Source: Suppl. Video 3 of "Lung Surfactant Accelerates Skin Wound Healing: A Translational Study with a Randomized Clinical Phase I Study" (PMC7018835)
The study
The authors test a commercial bovine lung surfactant, Alveofact (Alv), on scratched cell cultures, on skin wounds in mice, and on small blister wounds in human volunteers.

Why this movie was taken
It is one of three scratch-test films of keratinocytes: untreated (video 1), 0.01 mg/mL Alv (video 2) and 0.1 mg/mL Alv (video 3, this one). The main figure legend that refers to the videos names 0.5 rather than 0.1 mg/mL, so the exact dose is not fully certain. Primary human keratinocytes from foreskin were grown to confluence and scratched with a 200 µL pipette tip. Phase contrast, single panel, no fluorescent marker, 37 °C and 5% CO2. Images were taken every 2 min and the tests are stated to last 24 h; about half of the file's 723 frames are repeats, so the time per distinct frame is unsure. No clock or scale bar is printed. The authors say image quality differs here because of a camera problem.

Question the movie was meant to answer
How do keratinocytes beside a scratch behave over time at this surfactant dose, and does the width of the gap change?

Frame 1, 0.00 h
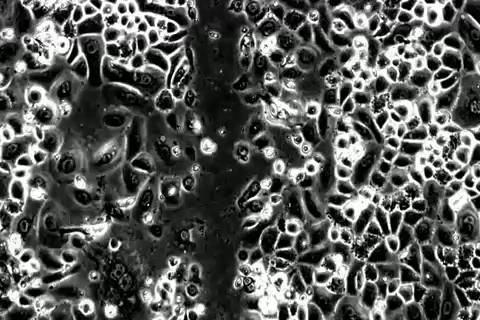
Primary human keratinocytes, the main cells of the epidermis, are being filmed just after a pipette tip has torn a cell-free lane through their layer. In culture they normally form a cobblestone sheet joined by cadherin junctions and desmosomes and held to the substrate by integrins. In other keratinocyte work, a free edge and signals from damaged cells lead border cells to extend actin-driven lamellipodia and pull their neighbours along, while division replaces cells more slowly. The experiment asks whether lung surfactant, a mix of phospholipids and surfactant proteins, alters that response.

Here closure has not visibly begun: the lane is open along its whole length, holding only a few rounded cells or fragments, and few border cells show a broad lamellipodium. The two banks start unequal. One is densely packed with small polygonal cells, whereas much of the other has scattered, flattened cells with bare-looking ground between them, so cells there could spread sideways as well as into the wound. Large flat cells with visible nuclei are probably more differentiated or ageing. Phase-bright round cells may be loosened, dividing or dying, and the coarsely granular ones are probably stressed or vacuolated; a still image cannot separate these.

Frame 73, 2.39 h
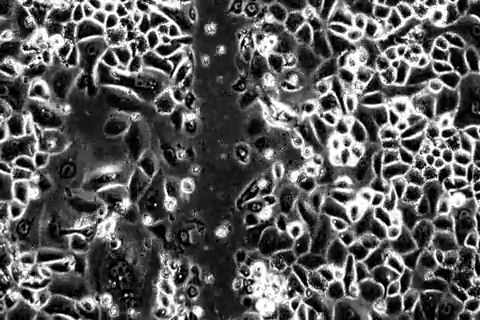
The keratinocytes are active, but almost none of that activity is directed into the wound. The lane keeps its width over this interval. Border cells hold their positions, and the bright bodies in the lane come and go, so they are probably drifting debris or loose cells rather than migrants. A lag like this is common while border cells recover, polarise and build adhesions; poorly attached or damaged edge cells could also explain it.

Behind the edges, cells in the dense bank slide and change shape while keeping contact, which fits junctions being remodelled in a living sheet. On the sparser bank, several rounded cells far from the scratch flatten into polygonal neighbours. One bright cell deep in the dense bank, with a dark central bar at first, soon shows two dark centres, probably a division.

Many granular cells smooth out within an hour or two while others become granular, so lasting stress is less likely than I suggested; reversible surface ruffling or blebbing is possible, with compression exaggerating the texture.

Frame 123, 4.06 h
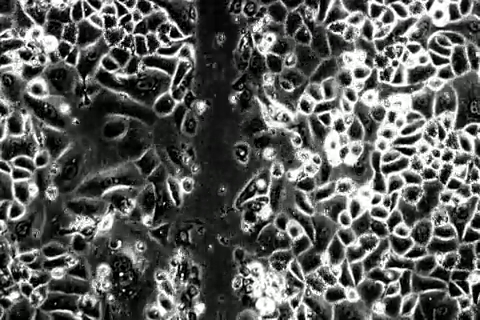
The keratinocytes are still rearranging within their own territory rather than closing the wound. The lane narrows little, if at all, and the border cells build no broad sheet of lamellipodia into it. Some border cells on the sparser bank stretch along the edge instead of across it, as if junctions with their neighbours still outweigh any pull into the gap.

Spreading is clearest well behind that edge. A bright, narrow cell flattens into a long, broad one over formerly bare-looking ground, mostly after about 3.5 h, which implies new substrate adhesions there. So these keratinocytes can spread at this dose, and the slow edge probably reflects local damage or incomplete polarisation. Nearby, a very large granular cell seems to lose its broad outline, possibly by retraction, though poor contrast could hide a thin margin.

In the dense bank, a bright, rounded cluster persists while surrounding cells shift and reshape. Its cells are probably crowded or weakly spread; lasting for hours makes synchronous mitosis unlikely.

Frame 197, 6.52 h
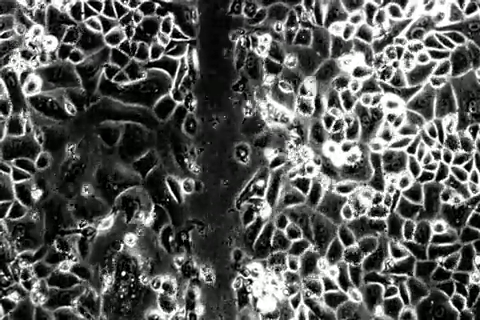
The keratinocytes keep expanding and reshaping inside both banks, but still do not convert this into wound closure: the lane shows no clear narrowing, and a lone cell at the dense bank's margin has stayed in place. Border cells remain stretched along or oblique to the edge. Because neighbours behind them remodel freely, the block is probably local, such as damaged edge cells, a poor substrate or weak front-rear polarity. One film cannot attribute it to surfactant.

In the dense bank, a rounded granular cell flattens into a narrow spindle between about 4.9 and 5.3 h, and cells nearer the wound gradually broaden, implying new adhesions or looser packing. The bright rounded cluster persists, so weak spreading there is long-lived. Granularity elsewhere appears and clears within about half an hour, favouring reversible surface activity.

On the sparser bank, the large granular cell again shows a broad, thin apron, so the retraction I suggested was probably a loss of contrast.

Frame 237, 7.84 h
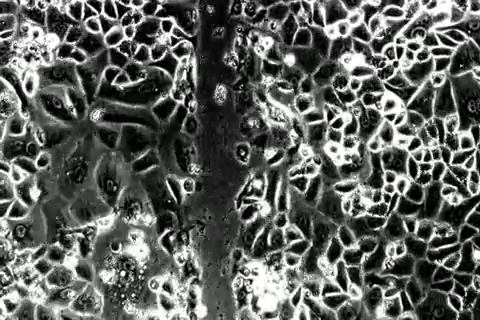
The keratinocytes leave the wound open and narrow it by at most about a tenth, as parts of the dense bank's ragged margin fill in. The lone cell at that margin stays put, and the bright bodies in the lane do not persist as advancing cells.

Behind the edge, a dense-bank keratinocyte divides. An angular cell balls up by about 6.7 h, elongates and turns two-lobed by about 7.4 h, and is replaced by two adjoining cells by about 7.7 h, which start to flatten. Part of this sheet is therefore still cycling at this dose, although a division this deep does not itself move the edge.

On the sparser bank, very large, thin cells become recognisable, their nuclei and curved borders sharpening mostly from about 7.2 h. Much of the ground I called bare was therefore probably already covered, so some of the earlier "spreading" may have been over or between these cells. Their borders may be thickening or tightening against neighbours, but a rise in image contrast would also reveal them. Such broad, flat cells are often differentiating or senescent and usually migrate poorly, which could help explain this slow edge.

In the dense bank, granular cells near the wound smooth into polygons, and the bright cluster begins to resolve into separate cells late in the interval, perhaps as they flatten. The large granular cell keeps its apron, while bright bodies gather over it, probably loose cells or debris.

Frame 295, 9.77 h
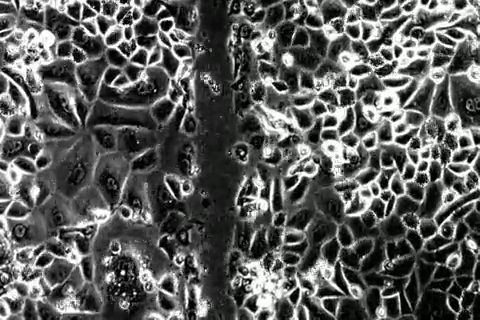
The wound stays open while the keratinocytes behind it become a more clearly joined pavement. The lane hardly narrows over this interval, its lone marginal cell has not advanced, and no border cell sends a lasting sheet into it. Dense-bank cells behind the edge do shift toward the wound, but only by a fraction of a cell's width, and the margin itself does not follow. The lane has lost about a fifth of its starting width in almost ten labelled hours, so these edges are slow rather than still waiting to start, though the time scale is uncertain.

On the sparser bank, the broad, thin cells now show continuous shared borders, several meeting at one point. This supports my correction that they already covered the ground; firmer junctions could sharpen their borders, but so could reduced glare. Bright bodies over the large granular cell mostly clear by about 9.1 h while its apron persists, so they were probably loose cells or debris.

In the dense bank, a granular patch well behind the edge resolves into small polygonal cells, mostly by 8.8 h, consistent with flattening and renewed contact. Nearby, one angular, bright cell gradually rounds up; without visible daughters, this could be division or loosening. The cluster beside the wound looks less glaring but remains rounded and poorly spread.

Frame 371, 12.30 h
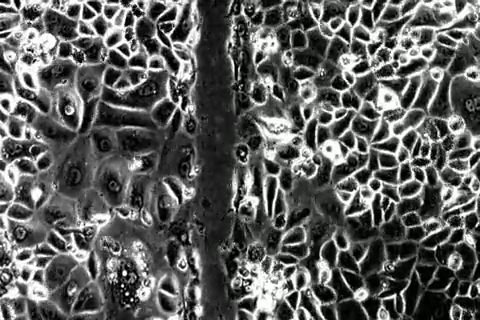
The dense bank shifts toward the wound while its front line gains little. Keratinocytes behind the margin close up against the border cells and fill its notches, and the front edges forward in places, so the lane narrows slightly and is now a quarter to a third narrower than at the start. The lone marginal cell stays put. Slender border cells on this bank lie along the edge rather than across it, and none sends a lasting sheet into the lane. A sheet that arrives and then packs along its border suggests that something at the edge, rather than immobility behind it, limits closure.

Behind that edge, many small, crowded cells become broader polygons with continuous shared borders, mostly by about 11 h, which suggests spreading and junction remodelling; reduced glare may exaggerate this. Next to them, an elongated cell or small group draws into a lobed, granular clump by about 11 h and stays that way, probably through blebbing or loosening. A domed, bright cell with a dark centre turns from round to angular without visible daughters. If it is the cell I earlier saw rounding up, division is now unlikely and reversible loosening more likely.

On the sparser bank, broad, flat cells with clear borders emerge beside the large granular cell, so spreading capacity persists there too.

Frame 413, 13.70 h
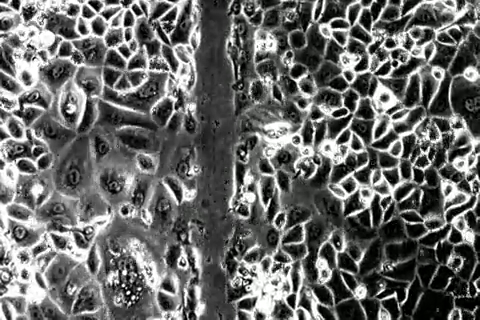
The keratinocytes still rearrange within their banks without closing the wound: the lane keeps its width. The closest thing to an edge response is on the dense bank, where a bright, pointed cell just behind the margin becomes more compact while a thin, streaked, fan-like area appears beside it, mostly after 13.2 h. This may be a spreading lamella or an underlying flat cell being uncovered, but it does not enter the lane. The slender cells nearby become shorter and broader, so edge-parallel stretching is partly reversible.

On the sparser bank, small cells now meet at one point like wedges, clearer from about 13 h. In other epithelia such rosettes form when shared borders contract, though sharper contrast could contribute.

Deeper in the dense bank, a lens-shaped cell becomes distinct by 13 h. One domed cell grows irregular and granular, while the angular one persists without daughters, weakening division further. Granularity still comes and goes among neighbours, favouring reversible surface activity.

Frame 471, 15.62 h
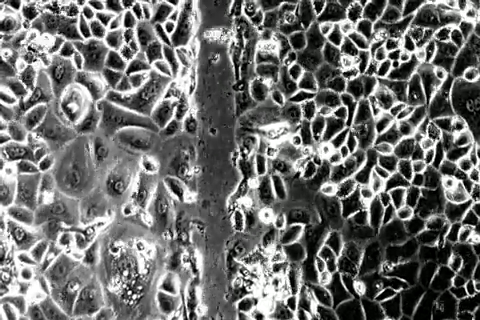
The keratinocytes keep exchanging neighbours and changing their adhesion without closing the wound: the lane keeps its overall width, although the dense bank's margin becomes slightly notched. A granular body in the lane shifts back and forth along it, so it is probably floating rather than crawling.

On the sparser bank, the rosette loses its single meeting point, mostly from about 14.7 h, and its cells regroup in a looser arrangement. In other epithelia, rosettes resolve as new borders grow between cells, and that may be happening here.

In the dense bank, the angular, domed cell dims and flattens into a granular one without visible daughters, supporting reversible loosening. Just behind the margin, a slender cell instead rounds up by about 15.3 h and is a bright ball by the end; it could be entering mitosis or detaching. The fan-like area gains a firmer arched border but does not advance, favouring an uncovered flat cell over a new lamella.

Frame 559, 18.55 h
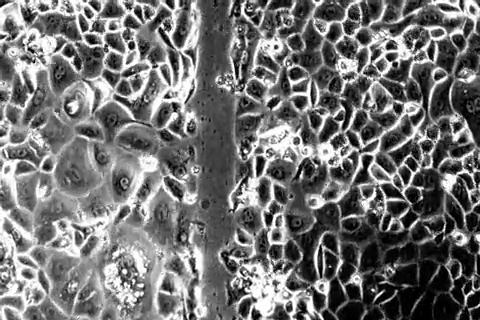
The keratinocytes can divide and fill small spaces inside their sheet, yet the wound stays open: the lane keeps its overall width, and at most one dense-bank border cell bulges slightly into it by the end. Granular clumps in the lane still come and go, as drifting debris would.

Behind the dense bank's margin, the cell that had become a bright ball stays rounded at 16.1 h, looks two-lobed by 16.6 h and is replaced by two adjoining cells by 17.1 h, which flatten. Mitosis is therefore likelier than the detachment I also considered.

Nearby, a smooth patch shrinks, mainly after 17.6 h, as neighbouring cells broaden and gain sharper borders. It could be bare substrate being covered or a thin cell being crowded. Beside it, another cell stays bright and rounded without daughters.

On the sparser bank, a long cell shortens into a polygon by about 18 h, probably by releasing its adhesion at one end. Motility is thus retained but still not directed into the wound.

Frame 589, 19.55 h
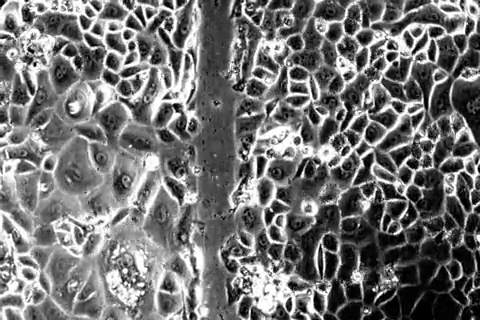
The keratinocytes go on settling into a tighter pavement on both banks, but nothing pulls that pavement into the wound: the lane keeps its width, and the dense-bank border cell that bulged earlier gains a rounded outline without advancing.

Behind that margin, two compact, bright-rimmed cells broaden into larger polygons, mostly between 18.9 and 19.2 h, probably by renewing adhesion. The smooth patch nearby no longer clearly shrinks, so its covering has stalled, and the bright, rounded cell beside it shifts slightly but still yields no daughters, making ordinary mitosis less likely than weak attachment.

On the sparser bank, an oval, bright-rimmed cell turns angular and dimmer, mostly after about 19.2 h, which suggests flattening against its neighbours. A broad cell between it and the large granular cell gains a sharp outline.

A granular clump briefly appears over the smooth patch and clears by 19.4 h, so some transient granularity I called surface activity was probably debris or an imaging effect.

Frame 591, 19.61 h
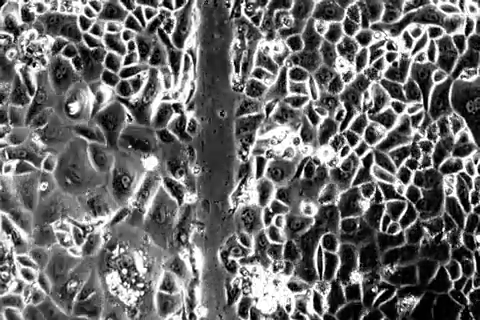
The keratinocytes make no visible move in this interval of only a few labelled minutes: the lane keeps its width, and the border cells, the dense-bank bulge and the bright, rounded cell behind it all hold their places. This is too short for much crawling or spreading, so the stillness says nothing new about why the edge is inactive.

On the sparser bank, the broad, thin cells keep their nuclei and neighbours, but the lower border of one fades and the large granular cell's apron becomes harder to trace as the image dims. Junctions are unlikely to have loosened so fast without any cell shifting, so the border sharpening I tentatively linked to firmer junctions at 7.8 to 9.8 h may have been largely optical.

A small body in the lane shifts, and a granular clump appears deep in the dense bank while the cells around it stay put; both are probably loose debris.

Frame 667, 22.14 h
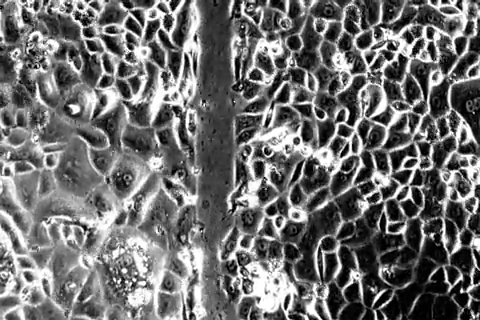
The keratinocytes resume filling small spaces inside the dense bank while the wound stays open: the lane keeps its width and the border cells send no lasting sheet into it.

Behind that margin, the long-rounded cell becomes angular by about 20.4 h and is wedged among its neighbours by 20.9 h, without a clear pair of daughters. It does not stay spread: from about 21.7 h it draws in again and is a small, bright ball by 22.1 h. This supports the weak attachment I favoured over mitosis, and shows that the hold it regained was unstable. Meanwhile cells with sharp borders occupy the adjoining smooth patch, so its covering had only paused; a thin cell being crowded remains possible.

Farther back, a lens-shaped cell also shortens into a bright ball by about 20.9 h and stays compact and bright. It has probably lost adhesion or entered mitosis, but no daughters are evident.

On the sparser bank, an angular cluster above the large granular cell rearranges into a row of compact cells, and a finger-shaped cell gains a clear outline. Adhesion and neighbour contacts thus remain changeable late in the film, without driving closure.

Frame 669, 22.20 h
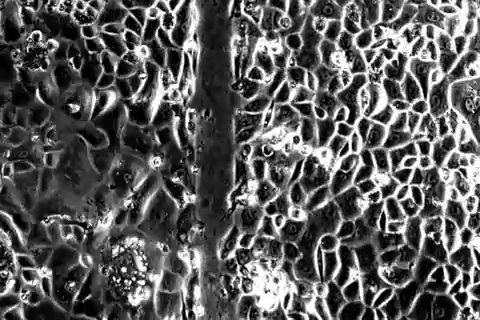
The keratinocytes do not visibly reorganise over these few labelled minutes, too short for much crawling or spreading. The lane keeps its width, border cells on both banks hold their places, and the compact, bright cell deep in the dense bank still shows no daughters.

On the sparser bank, broad, thin cells lose much of their outline and the large granular cell's apron almost disappears. Nuclei and surviving borders stay in place while the whole area darkens abruptly, so this is an imaging change rather than retraction or junction loss. It repeats the fading at 19.6 h, so border sharpness in these thin cells is a poor measure of junction strength.

The row of compact cells and the finger-shaped cell remain recognisable, so their recent rearrangement was probably real. The granular cell's bright inclusions also keep their pattern, suggesting that they are vacuoles or granules held within it, whereas small bodies around it shift or appear, as loose debris would.

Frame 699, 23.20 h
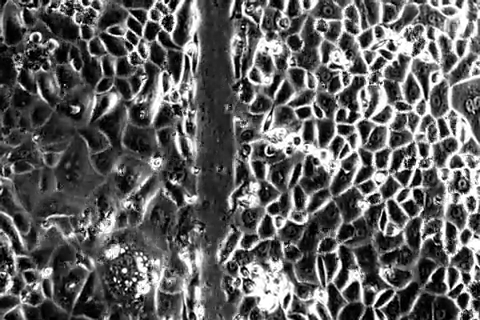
The keratinocytes keep reshaping inside both banks, but nearly a labelled day after wounding the lane is still open along its whole length, at about two thirds of its starting width. It does not narrow further in this interval, no border cell spreads out across it, and the granular clumps crossing it change place within minutes, as drifting debris would. A bright, round cell near the sparser margin stays fixed without daughters, so it is probably an attached but poorly spread or dead cell rather than one in mitosis.

On that bank, the finger-shaped cell becomes angular late in the interval and its borders meet those of its neighbours, which suggests adhesion and contacts being rebuilt. The large granular cell's apron is visible again, supporting the optical fading I described. Its bright inclusions now break into smaller, scattered spots, so their stable pattern was only short-lived; vesicle movement or flattening of the cell could explain this.

In the dense bank, a round cell capping a slender neighbour turns angular and granular, probably by spreading. The sheet thus stays mobile internally, without closing the gap.

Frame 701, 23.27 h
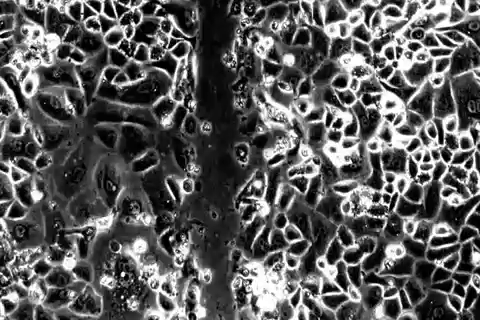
The keratinocytes have not rearranged in these few labelled minutes. Almost every small cell in both banks takes on a new shape, position and set of neighbours between two successive moments because the film has returned to about 7.45 h: the same cells, the same bright bodies in the lane and even the same dividing cell reappear.

Nothing here is a late response. The bright, rounded cells and broad, thin patches in the dense bank belong to the earlier, less settled sheet, and the granular cell's mostly dark inclusions are its earlier state, so no sudden detachment, death or vacuole change needs explaining. The lane is also wider again, by roughly a fifth, because it has gone back to its earlier width; the wound has not reopened.

Set side by side, the two moments show what the cells did between 7.45 and 23.2 labelled hours. The most spread cells, such as the large granular cell and the very large flat cell at the dense bank's far side, kept their places, while smaller cells exchanged neighbours around them and the dense bank's ragged margin filled in and straightened. Labelled time from here on cannot be used.

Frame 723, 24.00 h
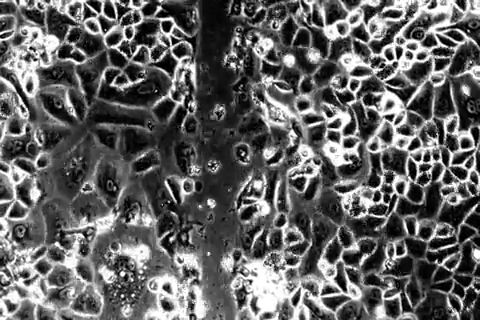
The keratinocytes in these last frames are those of about 7.5 to 8.2 h, replayed in their original order, so the nominal end of the film shows no late state of the wound. The lane's width and the positions of the border cells here belong to that earlier time and cannot be read as an endpoint, and the granular clumps in the lane are the same drifting debris.

What the stretch does show again is the division behind the dense bank's margin. The bright, two-lobed cell dims into two adjoining, flatter cells that respread side by side, so it is the division I described before, not a second one. A granular patch nearby keeps its texture through most of the stretch, and neighbouring cells change shape only gradually, as in the first showing.

On the sparser bank, the broad cells and the granular cell's dark core with its bright spots stay put, which fits vacuoles held inside it at that stage.

The latest state that the film records is therefore at about 23.2 labelled hours: the sheet is intact and joined and the wound is open. Survival and division beyond that point are not shown, and only the companion films could show whether surfactant contributes.

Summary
Primary keratinocytes normally close a scratch when border cells polarise, extend lamellipodia and pull on junction-linked neighbours. Here they mostly remodelled their sheet, and the wound narrowed slowly and then stopped. At 0 h the banks contained rounded cells, crowded cells and ragged margins. By 7.84 h broad, thin cells were recognisable on the sparser bank, and by 15.62 to 22.14 h both banks were more continuous pavements. Dense-bank cells drifted toward the wound by up to about one cell's width, closed up behind the border cells and filled the notches there. Neighbours exchanged, and a rosette formed (about 13 h) and loosened (about 15 h) as its single meeting point split. At least three cells probably divided: one in the first minutes, one at 6.7 to 7.7 h and one at 16.1 to 17.1 h. Another stayed rounded for hours, re-spread by about 20.9 h without daughters, and had rounded again by 22.1 h.

The film jumps back at 23.27 h and replays about 7.5 to 8.2 h to its end. The latest usable state is therefore about 23.2 labelled hours. Real duration is uncertain: if each distinct picture is 2 min apart, these cells were followed for only about 12 h.

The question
The movie answers partly. Beside the scratch, keratinocytes remain motile, spread, divide and change neighbours, but border cells mostly hold position or lie along the edge. The gap stays open along its whole length. Its typical width falls by about a fifth by 7.84 h and by about a third overall, with most of the loss before 12 to 13 h and almost none after about 15.6 h. More of this comes from the dense bank than from the sparser one.

The untreated film also ends with an open lane, roughly 40 to 50% narrower than at its start. At 0.01 mg/mL cells enter the lane and bridge it near one end, though thin cells make its width hard to follow. Less relative narrowing here could reflect the dose, but the starting widths, cell condition, camera and uncertain timing differ, and the authors say migration varied between donors. Single films therefore cannot show that this dose slowed or helped closure.

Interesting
1. Both margins become straight and many border cells align with them (15.62 and 22.14 h), while cells behind arrive and pack against the line. Straight stretches of margin also appear in the untreated and low-dose films, so surfactant is not needed for them. The tip may have stripped matrix, a known limit of scratch assays (PMC12731330), or grooved the plastic; surfactant coating the bare lane could add to this. Confidence in the pattern is high, in the cause low. Test by staining matrix, recoating the lane and using removable inserts, with and without surfactant.

2. A very large, flat cell keeps its place while its bright inclusions change, and it may have several nuclei. It could be senescent, differentiated or storing surfactant lipid. Confidence is moderate for vacuoles, low for cause. Test with DNA stain, senescence-associated β-galactosidase, involucrin and labelled surfactant lipid.

3. Some cells round for hours and rejoin the pavement without clear daughters, and one of them rounded a second time, whereas the probable divisions gave two cells within about an hour or two of rounding. This suggests reversible, unstable adhesion, with moderate confidence. Test by imaging labelled histone and paxillin, with a death dye, at each dose.

